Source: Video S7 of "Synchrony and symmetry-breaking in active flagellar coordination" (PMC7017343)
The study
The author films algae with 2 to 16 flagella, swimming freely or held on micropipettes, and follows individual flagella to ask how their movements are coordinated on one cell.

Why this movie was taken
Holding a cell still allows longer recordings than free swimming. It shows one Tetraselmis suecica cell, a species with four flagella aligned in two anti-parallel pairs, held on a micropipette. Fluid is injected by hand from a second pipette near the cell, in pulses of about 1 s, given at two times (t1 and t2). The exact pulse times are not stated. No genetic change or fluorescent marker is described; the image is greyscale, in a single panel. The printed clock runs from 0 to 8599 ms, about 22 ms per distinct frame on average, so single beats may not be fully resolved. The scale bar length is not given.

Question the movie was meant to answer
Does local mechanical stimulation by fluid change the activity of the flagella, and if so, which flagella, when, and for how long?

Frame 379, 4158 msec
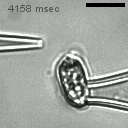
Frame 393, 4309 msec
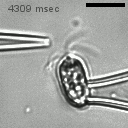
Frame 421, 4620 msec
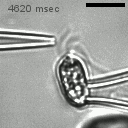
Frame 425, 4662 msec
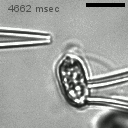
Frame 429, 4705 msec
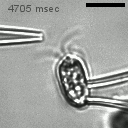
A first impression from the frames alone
Recruitment of the quiet pair coincides with a forward throw that also interrupts the pair already beating. Seen: at about 4333-4441 ms no flagellum reaches over the far flank. Flagella of both sides gather in front of the pit as about four nearly upright strands (4422 ms), then swing together and part by 4530 ms. Known: a related alga shows a brief touch-triggered shock with flagella thrown forward (PMC7616082). Inference: the second stimulus acts as a cell-wide event overriding an ongoing gait, possibly resetting phase, and sustained four-flagella beating emerges from it. A shock that ends in a wider gait than before would be a distinct behaviour.

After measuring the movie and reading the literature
Alga throws all four flagella forward when prodded
In one held four-flagella alga with only two flagella beating, the second of two pipette pulses was followed by all four flagella being thrown in front of the cell for about a tenth of a second and then by beating of all four, which looks like the shock reaction already known in related algae.

This is one event in one cell. Flow, paralysed-flagella and calcium controls do not exist in these movies, and beats are sampled about once per cycle, so cause, mechanism and phase resetting are untested.

Tetraselmis has two pairs of flagella. After the first pipette pulse one pair beats (seen on the right) while the other lies still on the left flank for about 3.5 s. Does the second pulse add the quiet pair smoothly, or through an event that also interrupts the active pair?

The event is there. At 4309 ms the left flagella leave the flank; from 4332 to 4441 ms strands of both sides lie in front of the pit, about four separable at 4398 and 4422 ms. Forward signal exceeds every control frame in 4 of 6 frames, and no control window of six frames (0 of 304) has as much forward signal or as little signal over the far flank. Two of the six frames are individually within the normal range, and by highest right-side peak the event is not unusual. The bundle swings from side to side while the tip creeps forward, which favours active movement over a steady jet.

It is less tidy than first described. Right sweeps return from 4464 ms, but forward signal recurs until about 4640 ms, and the left pair stays forward until about 4690 ms, when the tip withdraws. Flow or contact may shape that later part. The first pulse threw only the right pair forward, with the left pair bent against the tip, so both pairs were thrown in 1 of 2 pulses.

The posture matches the spontaneous shock of free Carteria, with no pipette present (figure 3a). The source paper draws this moment at 4.43 s and describes shocks in general as all-or-none with simultaneous activation. It does not call the second response a shock. Its raster shows the active pair without a gap and starts the quiet pair near 4.74 s, about 0.4 s after the movie shows it moving. In Pyramimonas octopus, touch-triggered shocks with flagella thrown forward and leading into runs are established (PMC7616082), so a shock ending in fuller beating is not a distinct behaviour.

I conclude, at about 75%, that this cell gave a stimulus-evoked shock from a half-active state. What remains new is that starting state, and the stretch of movement missing from the published raster. Whether one shock truly equalises unequal pairs needs repeats with a distant tip and faster imaging.

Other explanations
1. Bending by jet or suction as the main cause: about 12%. For: forward signal follows tip closeness; debris crosses in single frames, so flow is fast; all strands lean away from the tip at 4464 ms. Against: they lean towards the tip at 4375 ms and change side every frame or two. Flow direction unresolved. 
2. Direct contact: unlikely as first trigger (tip roughly 10 px from the nearest resting left flagellum at onset, by eye), but strands overlap the tip from about 4375 ms. For the left pair's long forward stay, trapping or continued stimulation is about 50%: it ends as the tip goes from x 55 (4597 ms) to 45 (4683 ms). 
3. Chance snapshot of normal strokes: under 3%; 0 of 304 control windows match. 
4. Recruitment without a shock, pairs starting out of step: about 10%; does not easily explain the far-flank gap.

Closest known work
PMC7616082 (opened), nearest outside the source: Pyramimonas octopus, stop-shock-run; flagella thrown in front, undulating, contact with one flagellum can trigger it, under 100 ms, shocks also interrupt runs. Same: forward throw, touch trigger, shock leading to full beating. Differs: eight flagella, another genus, not half-active at the start. 
PMC7017343 (opened), the source: same event drawn; shocks and phase-resetting reported in other quadriflagellates. 
PMC9683786: abstract only. 
What is left as new: a stimulus-evoked shock in a half-active T. suecica cell, and the mismatch between raster and movie in the 0.4 s before 4.74 s. The six searches gave no paper on induced shock in Tetraselmis among the titles shown.

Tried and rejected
Repeated or spliced frames: none. First sector measure rejected, pipette leaked into it; replaced by masked measures. Tip tracking is invalid after about 6.3 s, when the pipette has left. Tracer flow mapping failed. Phase-reset analysis not possible at this sampling. First pulse as control: only the right pair thrown forward, left pair bent against the tip, so it counts against a general all-or-none claim but is not a clean test. Highest right-peak test did not separate event from control.

